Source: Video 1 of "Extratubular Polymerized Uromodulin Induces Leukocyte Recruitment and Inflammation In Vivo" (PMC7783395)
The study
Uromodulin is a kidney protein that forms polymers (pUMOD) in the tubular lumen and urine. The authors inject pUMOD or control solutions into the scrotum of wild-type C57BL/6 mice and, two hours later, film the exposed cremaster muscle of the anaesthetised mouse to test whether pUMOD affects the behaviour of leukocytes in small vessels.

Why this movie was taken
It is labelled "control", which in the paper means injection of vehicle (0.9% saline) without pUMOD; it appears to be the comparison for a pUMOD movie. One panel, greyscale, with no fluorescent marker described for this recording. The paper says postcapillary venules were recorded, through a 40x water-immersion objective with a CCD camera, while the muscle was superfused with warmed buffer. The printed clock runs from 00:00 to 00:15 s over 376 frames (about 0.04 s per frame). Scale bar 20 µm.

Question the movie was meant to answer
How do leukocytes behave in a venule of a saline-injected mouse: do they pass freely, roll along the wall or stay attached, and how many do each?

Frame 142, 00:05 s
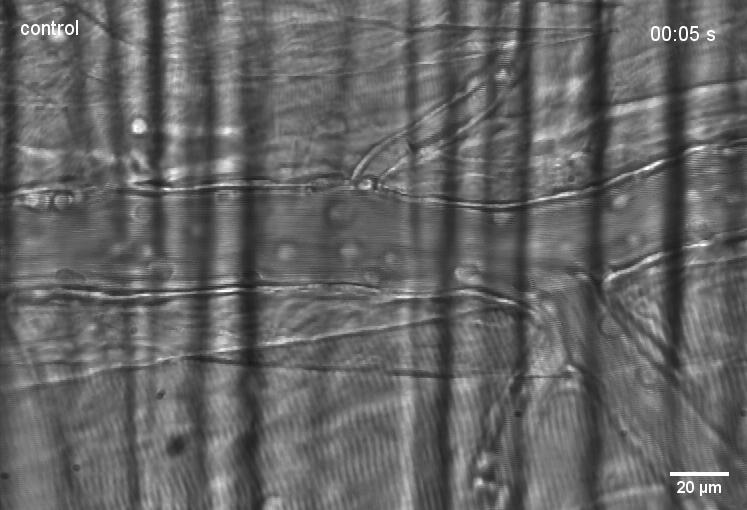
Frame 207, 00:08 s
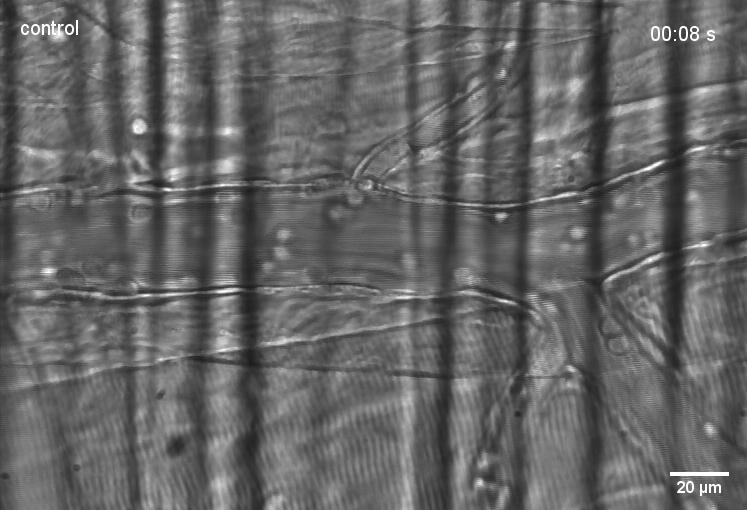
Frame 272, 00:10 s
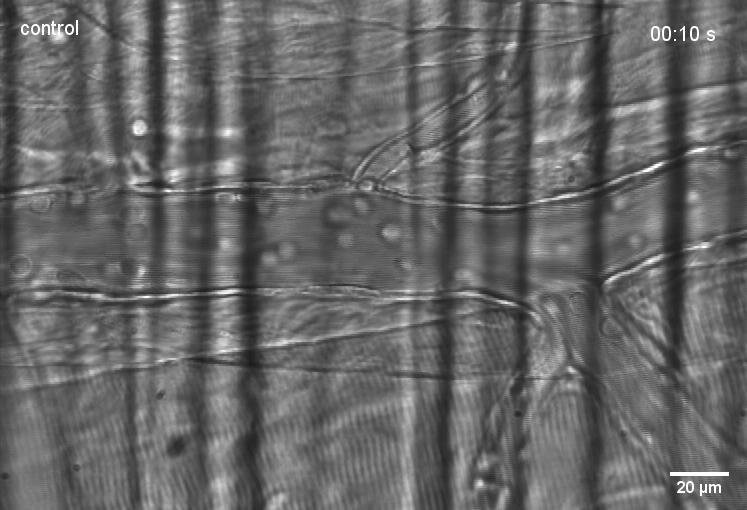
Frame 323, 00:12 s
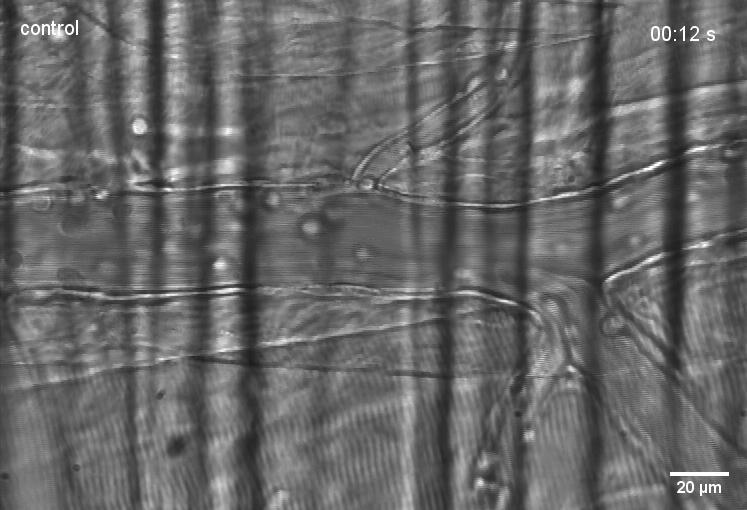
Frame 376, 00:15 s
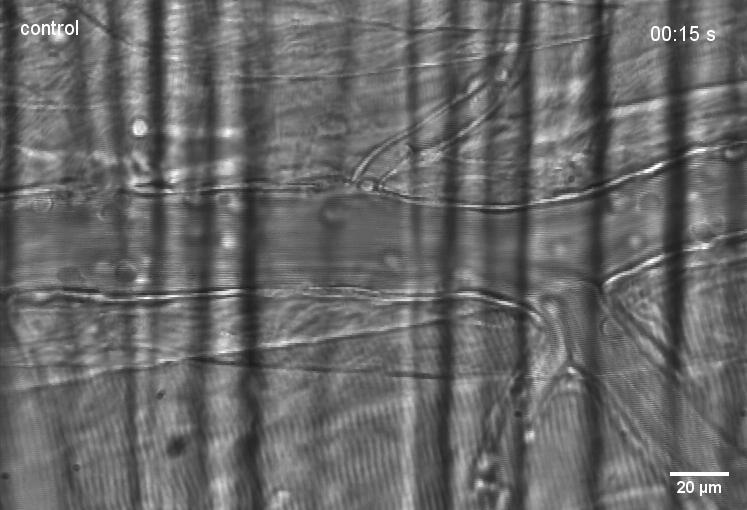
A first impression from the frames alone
Two long-held leukocytes about 50 µm apart loosen within about the same second. Both cells creep only a few µm over the first 10 s. The fixed band of the blurred cell in the kymograph ends near frame 263. The outlined cell holds almost the same site until about frame 258, has moved about 3 µm downstream by frame 279, and then keeps creeping at 1-2 µm/s. The notes treat these as separate events. Near-coincident release of cells that do not touch suggests a shared trigger, such as a brief rise in wall shear. The thinning of slow cells upstream from about 00:12 s would fit, because higher shear can reduce capture, but this is a guess. Two events can also coincide by chance, and cells at other sites (low oval, dark-rimmed, side-branch cell) did not release.

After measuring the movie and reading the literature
Two slow white cells speed up almost together
Two slowly creeping white blood cells in one small vein sped up within about half a second of each other, but only one broke free, each was being overtaken by its own rolling cell at the time, and rolling cells in general showed no clear speed-up, so separate local events or chance are more likely than a rise in flow.

In this saline-control venule many leukocytes roll leftward at about 10 um/s (median of tracked cells), while a few creep at under 1 um/s. The first reader saw two creepers, about 50 um apart, loosen together near frame 258 and suggested a shared trigger such as a rise in shear.

Two limits come first. Red-cell speed could not be measured, and I did not test systematically whether overtaking loosens held cells. Causes below are inferred from one pair of cells.

The near-coincidence is real for 2 of 2 cells, but release is real for only 1 of 2. The outlined cell changes slope at frame 239-252 and the blurred cell at 252-257, 0.1-0.6 s apart depending on the window, or 0.9 s in the widest. The blurred cell goes from 0.9 to 4 and then 11 um/s and leaves. The outlined cell goes from 0.95 to 2.3, then falls to 1.2 um/s, and in one wide window its change is better described as gradual.

The two cells do not touch each other, but each was being overtaken. The blurred cell's follower closed from 17 um (frame 254) to 8 um (266); the outlined cell's from 12 um (252) to 7.4 um (260). This fits local encounters but does not prove them. The blurred cell began before contact, was passed at frames 190-215 without release, and the dark-rimmed cell was passed repeatedly without change.

A vessel-wide shear rise should also speed rollers. Across frame 255 the 12 comparable tracks show none (median log ratio -0.04, null SD 0.15). An artificial 1.5-fold step gave +0.32, about 2 SD; 1.3-fold could be missed. Against my reading, pooled roller speed peaked slightly at that time, though similar peaks occur elsewhere, and two further slow cells quickened within about a second: one slipping off a neighbour in the side branch at 243-252, and the low oval at 269.

Chance is plausible but not overwhelming. Two pre-chosen random times would fall within 0.76 s in 11% of cases. The pair was chosen afterwards; with about six credible speed-ups, a given one has so close a companion in about 45% (my arithmetic). Video_2 showed only an adjacent pair shifting together.

The paper gives pooled speeds and counts, not release times. Sudden speed-ups of single rolling neutrophils are known (PMC8230032). Judgement: separate local events most likely; a small shear rise is not excluded.

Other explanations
1. Brief vessel-wide rise in wall shear, about 0.2. For: O, B, the side-branch cell (243-252) and the low oval (269) all quicken within about 1.2 s, 4 of 6 slow or held cells examined; pooled relative roller speed was at its highest in the window from frame 254 (1.25), although windows at 163 (1.23) and 215 (1.24) were nearly as high. Against: same-track median log ratio -0.04 at frame 255, null SD 0.15, with injected 1.5x giving +0.32 and 2x +0.61. The test is weak: 12 tracks, 1.5x is only about 2 SD, and 1.3x (+0.18) would be missed. The dark-rimmed and loop cells did not change.
2. Pure chance with no neighbour effect, about 0.4 (part of the 0.7). Two random times lie within 0.76 s in 11% and within 0.4 s in 6%, so for a pre-chosen pair this is uncommon. The pair was chosen after viewing. The detector listed 11 speed-ups, which would give 70% and 46%, but it lists B twice, misses O, and four entries with ratios of 21-32 may be linking errors. With about 6 credible events my arithmetic gives about 45% and 26%. The 2 close pairs against 6.1 expected (95% 2-12) argue against excess synchrony, but rest on this same imperfect list.
3. Breathing jerk or drift, about 0.03: the jerk recurs every 0.5 s throughout and a still cell outside the vessel does not move.
4. Tracking error from fixed stripes, about 0.02: first trackers failed this way, later tracks agree with raw kymographs.
5. Signal passing between the cells, about 0.02: no evidence.

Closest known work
PMC8230032 (opened, passages) is nearest: review of neutrophil tethers; rolling is jerky and tether breakage gives a sudden speed-up. Same: abrupt acceleration of a slow roller is an ordinary single-cell event. Differs: not two remote cells; tethers are not visible here.
PMC3281875 (opened, passages): in vitro flow and drag around an adherent neutrophil as a tumour cell approaches, collides and detaches. Same: neighbours alter local flow. Differs: different cell pair, and drag is reduced at contact, which goes against simple drag-driven release.
PMC7013535 (abstract opening only): catch-bond model with critical shear rates for detachment.
Left as new: only the single coincidence in this movie. No report of synchronous loosening of separated leukocytes appeared in seven searches, which cover titles and abstracts only.

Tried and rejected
Red-cell velocity from the two interlaced fields: positive- and negative-lag bumps of similar height and jumping lags, so no evidence either way. Plain template tracking locked onto dark stripes. O before about frame 70 discarded because the backward track jumped. Automatic tracks are fragmented (about 110 detections per frame); the event list contains a duplicate and probable mislinks. Video_2 automatic events rejected, wrong flow direction. Failed scripts: checks (array shape), 11 (bounds).

